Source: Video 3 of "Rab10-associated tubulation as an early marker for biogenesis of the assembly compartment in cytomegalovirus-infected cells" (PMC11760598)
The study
The authors infect mouse fibroblast lines with murine cytomegalovirus (MCMV) and examine how the cell's endosomal membranes are reorganised in the early phase of infection, focusing on the small GTPase Rab10 and proteins that work with it.

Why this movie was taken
It is a companion to movies of wild-type Rab10, using a GTP-locked mutant. NIH 3T3 cells carry doxycycline-inducible EGFP-Rab10 Q68L; expression was induced for 24 h, then cells were infected with Δm138-MCMV (lacking the viral Fc receptor gene m138; MOI 10). Right panel: label-free holotomographic refractive index image (grey). Centre: EGFP-Rab10 Q68L fluorescence (green). Left: overlay, with fluorescence in yellow-green. Refractive index was recorded every 2.5 min and fluorescence every 5 min; the file has about 145 frames, so about 5 min per frame. The printed clock runs from 06:00 to 18:00 (h:min), apparently time after infection. Scale bar 10 µm.

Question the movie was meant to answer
Where is GTP-locked Rab10 in infected cells, and does its distribution or intensity change over these hours?

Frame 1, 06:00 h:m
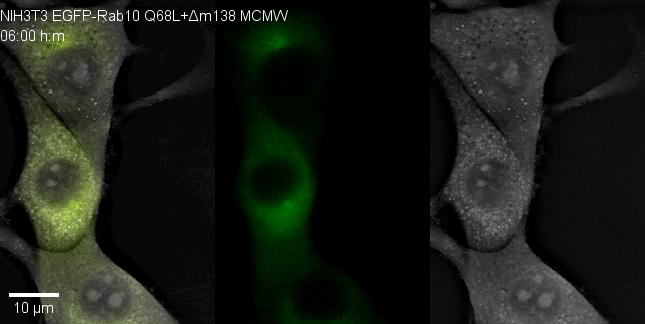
These mouse fibroblasts are, by the clock, six hours into MCMV infection. Other work places this in the early phase, when the cis-Golgi is displaced into an outer ring and early- and recycling-endosome membranes expand inside it beside the nucleus, forming a precursor of the virion assembly compartment; Rab10 is one of its earliest markers (PMC8398575). Rab10 normally cycles: GTP-bound, it sits on membranes and recruits effectors for endosomal recycling and Golgi-to-surface transport; after GTP hydrolysis, GDI extracts it to the cytosol. Q68L impairs hydrolysis, so the mutant should linger on membranes. The movie asks where this active form accumulates and whether that changes.

At present EGFP-Rab10 Q68L fills the cytoplasm and is excluded from the nuclei. The middle cell expresses most and concentrates it around the nucleus, especially along one side; the upper cell holds a compact patch beside its nucleus, and the lower cell is dimmer and more even. The haze could be cytosolic protein or small membranes blurred together, and differing brightness probably reflects uneven induction.

Refractive index shows spread, attached cells with intact nuclei and dense nucleoli. The upper cell contains small low-index vacuoles, probably fluid-filled endosomes, and dense granules, perhaps lipid droplets. Without an earlier or uninfected view, none of this can yet be attributed to the virus.

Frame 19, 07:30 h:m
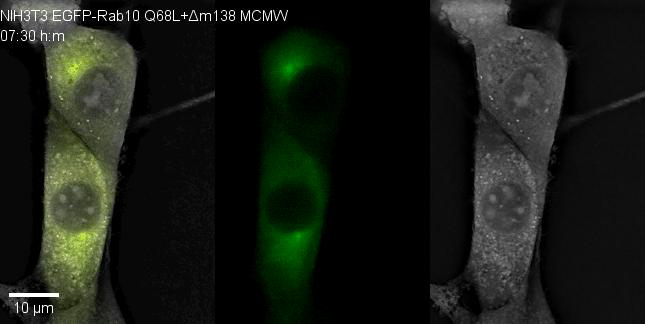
Active Rab10 is becoming more concentrated beside the nucleus. In the upper cell the patch sharpens into a bright core by 06:40 and then stays at the nuclear edge as a broader, brighter cluster; its peak rises by roughly 60% by 07:30, while the surrounding haze barely changes. In the middle cell, a small focus of EGFP-Rab10 Q68L already stands against the nucleus by about 06:10–06:20 and persists within a broad crescent of haze. A single focus per cell suggests membranes gathering near the microtubule-organising centre, probably by dynein-driven transport of recycling endosomes, though no marker here identifies centrosome or Golgi.

This fits early assembly of the viral pre-compartment. In uninfected fibroblasts, antibody staining shows very little endogenous Rab10 beside the nucleus (PMC7516400), but an overexpressed GTP-locked form might gather there without virus. Cell narrowing and thickening explain only part of the brightening: by 06:45 the core has brightened by about 30% with refractive index unchanged, and refractive index climbs mainly afterwards. A focus change could still contribute. The remaining haze means that blocked GTP hydrolysis has not put all the mutant on the juxtanuclear membranes. The middle cell elongates, but the cells and a neighbour's process shift together, so most of the displacement is shared field movement.

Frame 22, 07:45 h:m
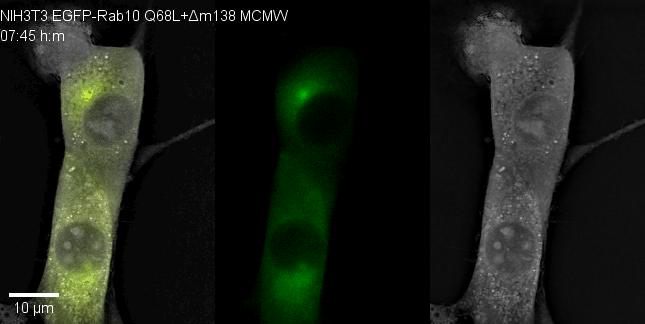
Active Rab10 stays anchored beside each nucleus without a clear net gain over these minutes. In the upper cell, the EGFP-Rab10 Q68L core blurs and then sharpens again by 07:45, always against the same side of the nucleus, as expected of a membrane cluster held near the microtubule-organising centre. In the middle cell, the small focus softens into a broad patch abutting the nucleus. Its membranes may have loosened, but the focus may equally have left the focal plane, since the upper cell's nucleoli also change outline, suggesting nuclear rotation or a focus change.

The middle cell's nucleus moves about 3 µm farther from the upper one, and the sharp seam between the cells fades, probably because their edges now overlap. A neighbour's process shifts along with the cells, so most of the remaining displacement is shared field movement. The unlabelled neighbour at the top looks rounder and rougher, perhaps detaching, while the upper cell's opposite corner draws out into a thin strand.

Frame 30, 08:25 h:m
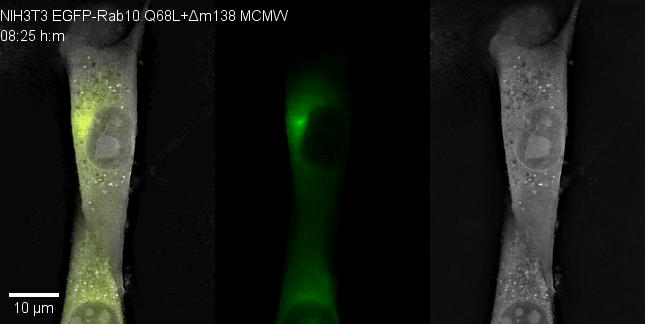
The upper and middle fibroblasts are pulling apart, while active Rab10 holds its place in the upper one. Their nuclei separate by roughly 10 µm, which shared field movement cannot explain. The cell body between them narrows, as expected if two polarised cells migrate or pull at opposite ends. The neighbour's process on their flank also fades between 08:10 and 08:20, having let go or left focus.

In the upper cell, the nucleoli keep rearranging in view, so the nucleus probably turns, yet the EGFP-Rab10 Q68L focus stays on the same flank. By 08:20 the nucleus is indented facing it, perhaps pressed by the clustered membranes and centrosomal region, or squeezed as the cell narrows; in other MCMV-infected fibroblasts an indented nucleus accompanies Rab10 build-up in the pre-compartment (PMC8398575). The focus brightens by about a fifth by 08:20, but refractive index and the surrounding haze rise as much or more, so a thicker cell could account for all of it.

In the middle cell, the broad patch comes to overlap the nucleus around 08:00–08:10. These membranes probably lie above or beneath it rather than having dispersed, before the cell moves mostly out of view.

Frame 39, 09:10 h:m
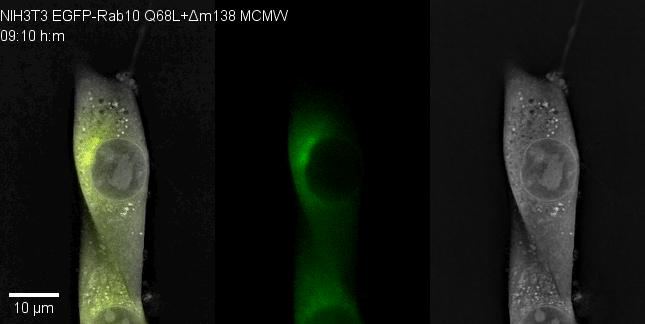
Active Rab10 stays beside the upper fibroblast's nucleus. Its compact focus is at its brightest so far between 08:35 and 08:50, then opens from 08:55 into a crescent hugging the nuclear edge by 09:10, and its peak dims by about a quarter. Over the same minutes the indented nucleus becomes nearly round and the cell body widens around it. The membranes probably remain tethered near the microtubule-organising centre and spread along the envelope as lateral squeezing eases. A shift in focal plane could also contribute, so this is redistribution of EGFP-Rab10 Q68L without a net gain.

Release of tension is plausible: the rounded neighbour leaves the upper cell's end between 08:40 and 08:50. The thin strand at the cell's other corner was already there before the neighbour left, so it is probably this cell's own retraction fibre or an older contact, now carrying a small knob. The upper nucleus then lies about 4 µm nearer the middle one, so the earlier separation was not fully sustained.

Dense granules group more tightly on both sides of the nucleus and occupy more area than at 08:25, while vacuoles persist; granules moving in and out of focus could explain part of this.

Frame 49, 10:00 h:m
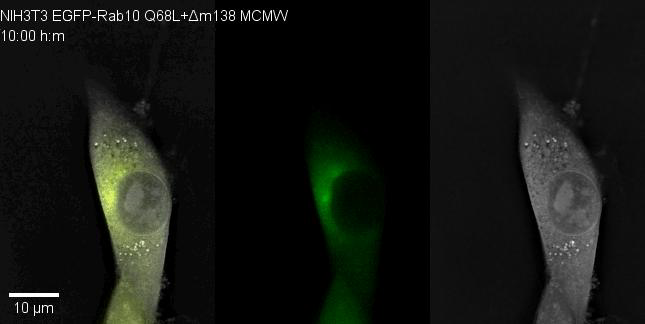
Active Rab10 in the upper fibroblast keeps its juxtanuclear home while its shape there fluctuates. The EGFP-Rab10 Q68L crescent tightens to a point by 09:20, broadens at 09:35, condenses at 09:45–09:50 and lengthens along the envelope again by 10:00. Since the nucleus stays nearly round throughout, my earlier link between crescent formation and easing of lateral squeezing now looks weak. Small membranes gathering and loosening around a fixed centre, or a structure tilting through focus, would fit better. Intensity shows no clear net gain, and the cytoplasmic haze persists.

The cell meanwhile changes its attachments. Its corner at the strand draws away by 09:45, so that the small knob hangs on the strand beside the cell's edge, and its blunt end becomes a single taper, probably through adhesion release and actomyosin contraction. The middle cell recedes several micrometres relative to the upper nucleus, reducing their overlap; shared field movement cannot explain this change in spacing. Dense granules remain at both poles of the nucleus, apart from the Rab10 focus.

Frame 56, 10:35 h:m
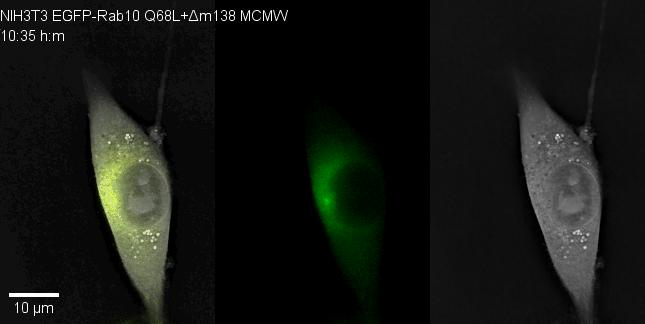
The two fibroblasts finish separating, while active Rab10 keeps its place in the upper one. The middle cell draws away from the overlap between 10:10 and 10:30, and the upper cell's end is revealed, or reshaped, as a slender tail. With a taper at both ends it is now a spindle, probably held by adhesions at its tips and pulled taut by actomyosin.

The knob travels 5–7 µm along the flank toward the nucleus, keeping close to the cell's edge as its strand straightens, so it is probably still attached to the cell.

Nucleoli change outline markedly between 10:10 and 10:20 and again afterwards, so the nucleus probably turns or tilts. The EGFP-Rab10 Q68L focus remains on the same flank throughout: it spreads into a dimmer arc along the envelope from 10:10, with a brief condensation at 10:25, and is point-like again at 10:35. These reversals again favour a fixed gathering site, with membranes loosening or shifting through focus, over steady recruitment.

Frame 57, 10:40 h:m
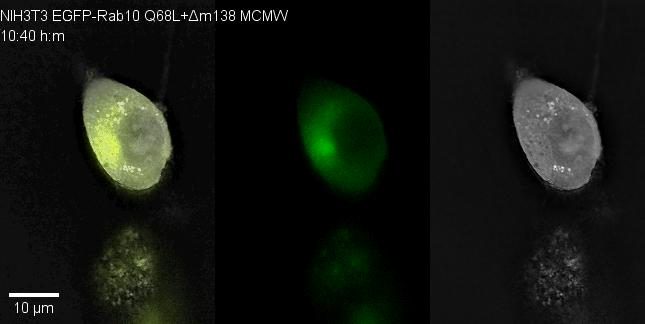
The upper fibroblast loses its hold at one end and recoils. Within one five-minute step the lower tail, which ran out of view, draws in by at least 25 µm to a smooth, blunt end, and the cell's visible outline shrinks by about a third. The opposite tip barely moves, while the nucleus shifts about 10 µm toward it. This supports the earlier idea of a taut spindle: adhesions probably failed and actomyosin tension pulled the cell body in. Cytopathic rounding, which MCMV causes early in other fibroblasts (PMC7516400), could contribute, but such a fast, one-sided recoil favours release.

Active Rab10 rides along on the same flank of the nucleus, so its anchorage survives the collapse. The EGFP-Rab10 Q68L point loosens into a broader patch: its peak is dimmer, but the brightly labelled area roughly doubles. Granules crowd around the nucleus, whose outline blurs. Total EGFP in the cell rises by less than a tenth, and a shorter, thicker cell stacks more membrane in the light path, so the larger patch is not evidence of recruitment.

Below, a speckled, blurred EGFP-positive body appears, perhaps the middle cell rounded up out of focus; its identity and condition remain uncertain.

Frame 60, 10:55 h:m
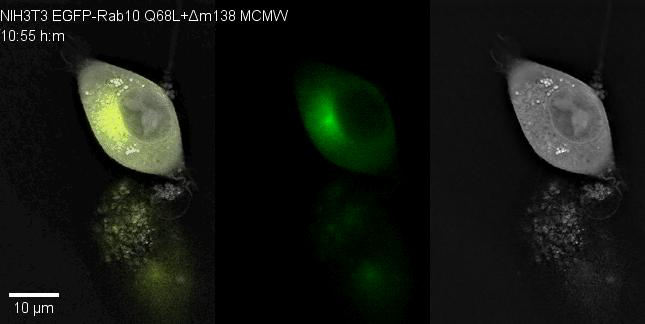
The upper fibroblast steadies after its recoil and begins to re-extend, so the collapse is not progressing into cell death or lasting cytopathic rounding. Its blunt end draws into a corner with fine fibres by 10:55, the opposite tip also shows fine threads, and the cell lengthens from roughly 26 to 30 µm. This supports adhesion release followed by renewed attachment. The nucleus regains a crisp outline and distinct nucleoli, probably as the cell flattens or returns to focus.

Active Rab10 now concentrates strongly on the same nuclear flank. The EGFP-Rab10 Q68L patch tightens to a core by 10:55 whose peak is about 60% brighter than at 10:40, and brighter than at 10:35 before the recoil. Total EGFP in the cell and its refractive index hardly change over these minutes, so EGFP-Rab10 is probably moving into the cluster, or its membranes are packing together, rather than the cell simply thickening; a return to focus may add to it. Dense granules still lie at either side.

By 10:45 a thin-walled, granule-containing sphere with little EGFP sits beside the re-extending corner. It could be a bleb, a shed fragment or a neighbour's remnant. A separate, diffuse EGFP focus beyond the speckled body may be the middle cell instead, making my earlier identification doubtful.

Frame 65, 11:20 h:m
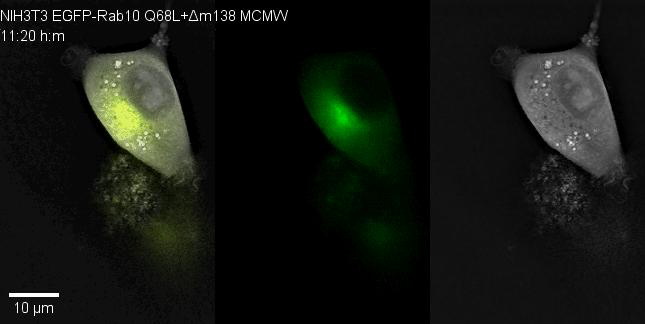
The upper fibroblast is re-establishing its grip: the two-ended cell becomes roughly three-cornered. One new corner rises along the neighbour's strand, and the knob moves from beside the nucleus to that corner's tip, so the strand probably carries tension. The lower corner advances over or absorbs the granular sphere, whose outline is lost by 11:10; this favours a bleb or protrusion of this cell, though covering or defocus would look similar. Folded protrusions persist at both other corners.

Inside, the nucleus shifts about 5 µm toward the strand corner while the EGFP-Rab10 Q68L focus stays near the cell's middle. The focus therefore moves from beside the nucleus to its lower flank, still touching it, which qualifies my earlier "same flank" description. In other migrating fibroblasts, the centrosome stays central while the nucleus moves, so active Rab10 membranes are probably anchored there. The focus alternates between point and streak without clear gain, while dense granules loosen from their clusters, perhaps as the cell flattens.

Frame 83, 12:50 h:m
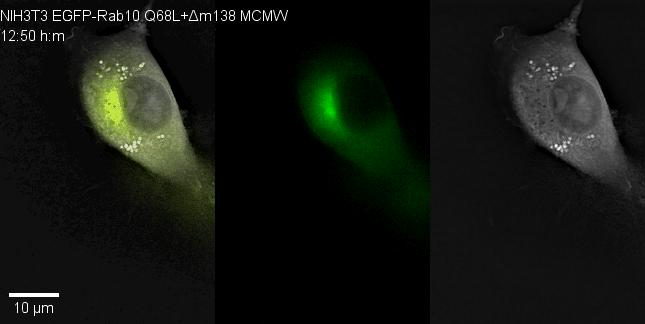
The upper fibroblast is rebuilding a long tail, and active Rab10 returns to the side of the nucleus instead of following the new cell centre. The lower corner lengthens past 12:05 and runs out of view by 12:35–12:50, while the opposite end dims to a thin sheet, consistent with renewed spreading. Meanwhile the nucleus moves about 3 µm toward the tail, and the EGFP-Rab10 Q68L focus moves about as far the other way. This weakens my earlier idea that the focus simply holds the cell's middle; a site coupled to the nuclear envelope, perhaps the centrosomal region, fits better.

The cluster peaks in brightness between 11:40 and 12:20, then settles against the nucleus and lengthens into a short bar, ending about as bright as it began. Over the same time refractive index at the cluster falls by about a quarter as the cell spreads and thins. The concentration that appeared after the recoil therefore outlasts the contracted shape, which argues that active Rab10 membranes really accumulated there rather than being piled up by a thicker cell.

Small low-index vacuoles pepper this zone, whereas dense granules lie mainly on either side, suggesting that different organelles are sorted around it. The speckled body fades from 11:35 and is lost by about 12:35; it may have detached, been covered or left focus.

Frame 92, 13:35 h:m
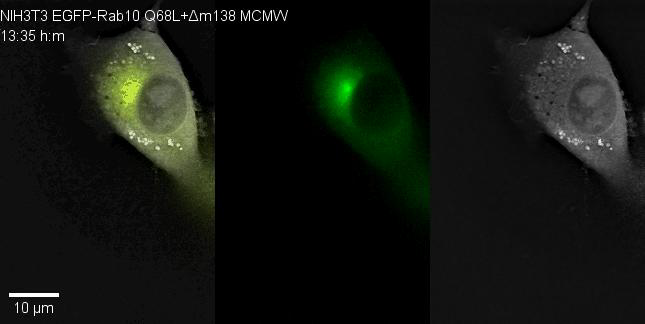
Active Rab10 remains gathered against the upper fibroblast's nucleus, but its gathering site now slides along the envelope. The EGFP-Rab10 Q68L bar is still long at 13:00, draws into a rounder patch by 13:20, and by 13:35 is a point about 3 µm nearer the strand corner relative to the nucleus, with most of that shift in the last step. Nucleoli also rearrange, so the nucleus may be turning beneath the membranes, or the centrosomal region may be moving. The "fixed" site of my earlier notes is therefore better called tethered but mobile. Intensity again shows no clear net gain.

Around it, organelles redistribute separately. Dense granules on the strand side move several micrometres toward that corner, while those on the tail side spread into a row. Low-index vacuoles look larger and more widely scattered by 13:35, perhaps through endosome swelling or fusion, though focus could contribute. The flank facing the focus thins into a faint sheet from 13:10, consistent with spreading there.

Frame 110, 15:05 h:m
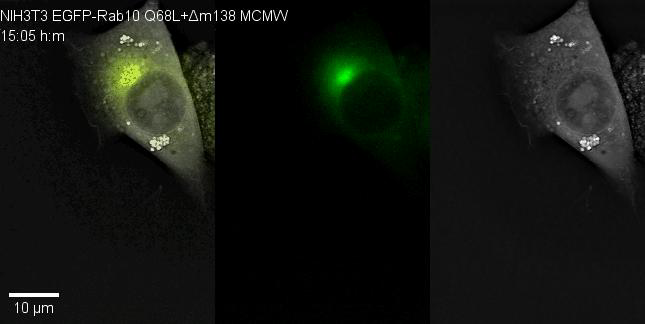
Active Rab10 continues its slide along the upper fibroblast's nucleus. The EGFP-Rab10 Q68L cluster splits into two points at 13:50, forms a streak that slips partly back by 14:05, then from 14:35 gathers on the shoulder facing the strand corner, a net shift of about 3 µm along the envelope. The centrosomal region may be reorienting, or the nucleus turning, since its nucleoli keep rearranging. The cluster dims around 14:00–14:15 and then recovers, while the tail-side haze stays dim, so its contrast with the rest of the cytoplasm rises although refractive index there is low. Selective loss from the haze or movement onto the clustered membranes would fit; thinning cytoplasm could explain the dimmer haze alone.

The nucleus widens from about 10.5 to 12 µm, with much of the increase by 14:00. Cell flattening fits, as the strand corner and focus-facing flank also broaden; it was about as large at 09:10, so this is poor evidence for viral nuclear enlargement.

The tail shortens or narrows to a visible tip with fine fibres. Dense granules on that side collapse from a row into one tight cluster by 14:10, probably by microtubule transport, remaining apart from Rab10. Vacuoles become less conspicuous, so my suggestion of swelling looks weak. A speckled, weakly EGFP-positive cell moves up alongside, perhaps the body lost earlier.

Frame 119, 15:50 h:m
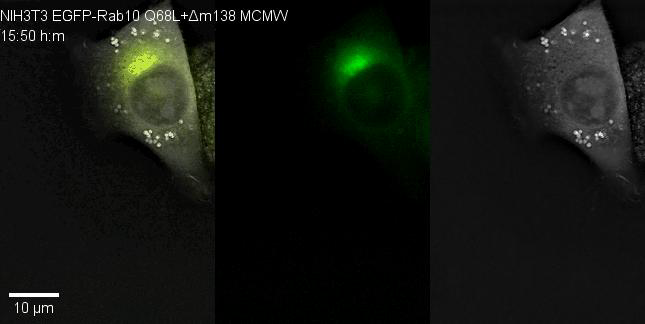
Active Rab10 slides a further 2 µm or so along the upper fibroblast's nucleus toward the strand corner and spreads from a near-point into a broader cap. The EGFP-Rab10 Q68L cluster lengthens along the envelope by 15:20, rounds at 15:30, then forms a short bar from 15:35. Its brightly labelled area grows modestly until 15:40, and its contrast with the haze reaches about eightfold at 15:30, the highest so far, while refractive index stays low and steady. Thickening therefore cannot explain the concentration, and modest accumulation on the tethered membranes is likely. By 15:50 the nuclear outline softens and faint EGFP appears over the nucleus, more likely from membrane or cytosol above or below it, or a focus change, than from nuclear entry.

Dense granules now disperse. The tight tail-side cluster persists until about 15:25, loosens by 15:30 and opens into separate groups by 15:40; the opposite group also spreads. Motor-driven transport along microtubules could account for both this and their earlier gathering. They remain outside the Rab10 zone, so the two organelle sets are positioned separately. Nuclear width stays about 12 µm, giving no support for continuing viral enlargement.

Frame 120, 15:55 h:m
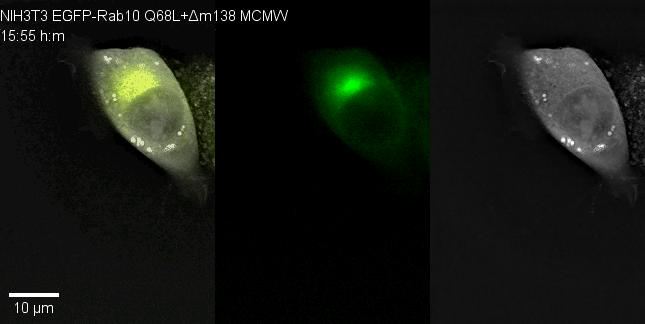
The upper fibroblast loses its grip at the strand corner and recoils toward its tail, a second abrupt release like that at 10:40 but from the opposite end. Within one step the corner draws in by about 9 µm to a blunt edge, and the thin sheet on the focus-facing flank withdraws, leaving a faint fibre outside. The tail tip barely moves, so adhesion failure followed by actomyosin contraction fits better than symmetric cytopathic rounding. The brighter refractive-index signal suggests a shorter, thicker cell.

Active Rab10 travels about 4 µm with the nucleus and keeps its place on the same shoulder, again supporting tight nuclear coupling. The nuclear edge flattens where the EGFP-Rab10 Q68L cluster abuts it, perhaps through crowding as the cell contracts. The cluster broadens and brightens, but thickening could explain this without recruitment. EGFP over the nucleus fades, arguing further against nuclear entry. Dense granules are drawn closer to the nucleus, lining its tail-side edge outside the Rab10 zone.

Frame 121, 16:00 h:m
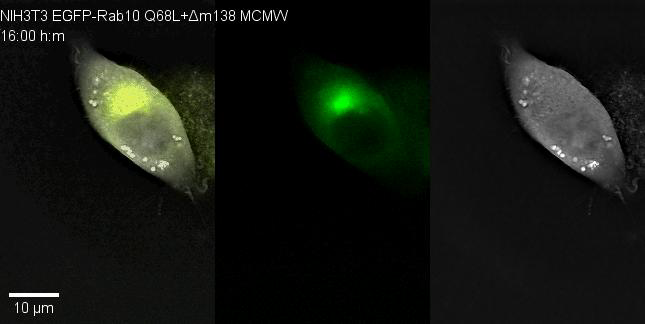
The upper fibroblast keeps retracting from its lost strand corner and pulls into a spindle, so the release that began at 15:55 takes more than one step. The blunt edge and its shoulder draw in, leaving a diagonal flank, while the opposite side of that end tapers to a tip where the faint fibre now lies. The tail tip stays nearly in place, with curled threads beside it. Actomyosin tension between the two remaining attachments would explain this better than uniform cytopathic rounding.

Active Rab10 moves with the nucleus by about 4 µm and keeps its place on the same shoulder, so their coupling survives the continued contraction. The EGFP-Rab10 Q68L bar compacts into a rounder, brighter patch, while the nuclear outline and nucleoli blur. The cell is probably thicker and partly out of the focal plane, so recruitment remains unproven. Dense granules keep to the cell margins and tail side of the nucleus, outside the Rab10 zone.

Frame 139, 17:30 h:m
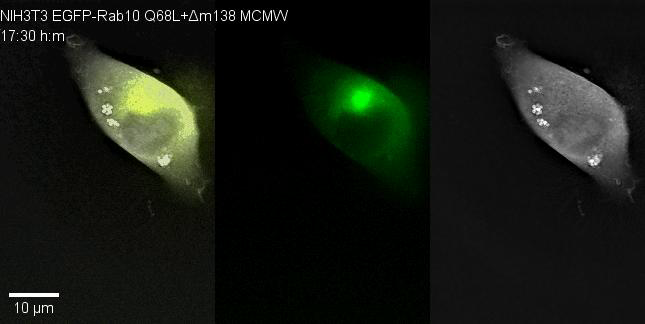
The upper fibroblast has stopped recoiling and holds a stable spindle, so the second release, like the first, is not leading to cell death. Unlike after 10:40, it does not regrow a long tail: both tips stay nearly in place with curled fibres moving around them, while the flank facing the speckled neighbour bulges by 17:15.

Active Rab10 expands beside the nucleus. The brightly labelled area of the EGFP-Rab10 Q68L cluster grows by about a quarter, from 36 to 46 µm², and its broader zone extends around the nucleus as an arm from about 16:55. Cell area hardly changes and refractive index rises by only about a tenth, so membrane carrying active Rab10 is probably accumulating. Total EGFP in the cell also rises, so continued expression may feed the growth, and thicker cytoplasm on the bulging flank may exaggerate the arm. The gathering site meanwhile slides about 2–3 µm along the envelope toward that flank, lengthening at 17:00 and rounding up from 17:15.

Dense granules repeatedly gather and loosen, ending in compact groups outside the Rab10 zone, probably through motor transport. Nucleoli change outline, and the nucleus appears indented beneath the cluster by 17:30.

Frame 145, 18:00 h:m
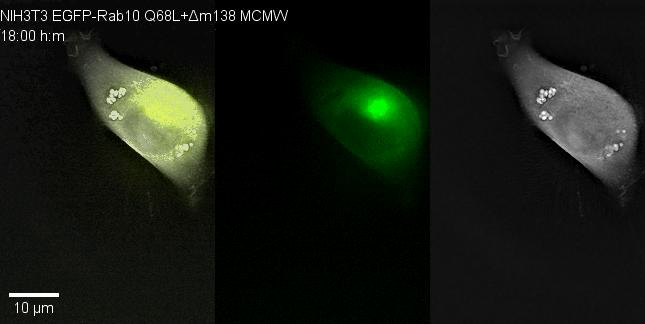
Active Rab10 keeps spreading around a compact core and ends the movie as a large domain against the upper fibroblast's nucleus. The EGFP-Rab10 Q68L cluster stretches into a bar along the envelope at 17:35, stays irregular through 17:45, then rounds up by 18:00, partly overlapping the nuclear shoulder. Its brightly labelled area grows from about 46 to 53 µm² in this half hour, and the arm seen at 17:30 persists along the bulging flank while the haze rises with it. The core shifts about 3 µm toward that flank, but cell body and nucleus move the same way, so little of this is sliding along the envelope.

The cell keeps both tips and bulges slightly further. Tail-side dense granules open into a string along the nucleus from 17:40, while the opposite groups merge into two clusters, again avoiding the Rab10 focus.

Across these hours, GTP-locked Rab10 stays at a tethered but mobile juxtanuclear site that grows from a faint patch into a domain many times larger, above persistent haze. The growth came in steps, early on, after the 10:40 recoil and from 15:55 onward, so both recoils helped to reveal it, but it held while the cell was thin. That fits the viral pre-compartment, in a setting where uninfected fibroblasts show very little endogenous juxtanuclear Rab10 (PMC7516400); rising expression remains a possible contributor.

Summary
Rab10 normally cycles between GTP-bound membranes and a GDI-bound cytosolic pool; Q68L should favour the membrane state. In the one fibroblast followed throughout, EGFP-Rab10 Q68L forms a faint juxtanuclear patch above a cytoplasmic haze at 06:00, sharpens to a core by 06:40 and then alternates between point, crescent and bar, as at 09:10, 11:20 and 15:50. Through these changes it grows: it brightens early, condenses strongly after the 10:40 recoil, keeps that concentration while the cell respreads, and expands from 15:55 into a large domain at 18:00. Dynein-driven gathering near the centrosome could explain the site but is not tested here.

The cluster stays beside the nucleus while the cell changes shape. The fibroblast separates from its neighbour by 10:35, loses one attachment and recoils at 10:40, respreads, and recoils from the opposite end at 15:55–16:00, becoming a spindle. The cluster also slides along the envelope, mainly from 13:35 to 15:50 and again toward 17:30. Dense granules repeatedly cluster and disperse outside its zone.

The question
Largely answered for this cell. GTP-locked Rab10 concentrates at one mobile juxtanuclear site, with a persistent cytoplasmic pool, and the site becomes brighter and larger. Its peak more than doubles by 12:00 and reaches the display ceiling by 15:55; its brightly labelled area goes from none at 06:00 to about 25 µm² at 11:20 and 53 µm² at 18:00. Thickening explains part of the jumps at 08:20, 10:40 and 15:55. It does not explain why the cluster stood about eightfold above the haze at 15:30, when refractive index at the cluster was close to its early values, or why the domain grew by nearly half from 16:00 to 18:00, when refractive index rose only about a tenth. Total EGFP was nearly level from 10:00 to 12:00 while the cluster's share of it rose, which favours redistribution onto membranes; after 15:50 total EGFP also rose, so continued expression may contribute.

In a companion wild-type Rab10 movie of an infected fibroblast, a similar patch grows from barely visible at 08:45 to about the same size at 17:00, so GTP locking is not needed for the growth. Both movies lack uninfected cells. Other work reports very little juxtanuclear Rab10 in uninfected fibroblasts, and Rab10 accumulation even with a mutant virus that does not round cells (PMC7516400). This one cell therefore fits the viral pre-compartment but cannot by itself show that infection causes the change or identify the membranes.

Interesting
First, the Rab10 cluster stays with the nucleus through both recoils yet slides along the envelope. This could mean centrosome–nucleus coupling through LINC complexes. I am confident of the association, not the mechanism; image centrosome and nuclear markers together and disrupt LINC or dynein.

Second, dense granules occupy several times more area from 12:00–18:00 than at 06:00–08:00, gathered into larger clumps, including while the cell is thin; low-index vacuoles become inconspicuous only after the 15:55 recoil. Lipid storage may be rising, as human cytomegalovirus increases lipogenesis in its host cells (PMC3731232). Confidence is moderate for the increase, low for identity; use lipid-droplet dye, endosome markers and three-dimensional refractive-index measurements, with mock-infected controls.

Third, compact nucleoli at 06:00 give way to a large irregular central body and crisp rim at 09:10, then several diffuse bodies at 15:50. Nucleolar remodelling or viral nuclear structures are possible, but nuclear rotation or focus could mimic this, so confidence is low. Test with fibrillarin, IE1 and viral DNA labelling in volumetric time-lapse, with and without infection.

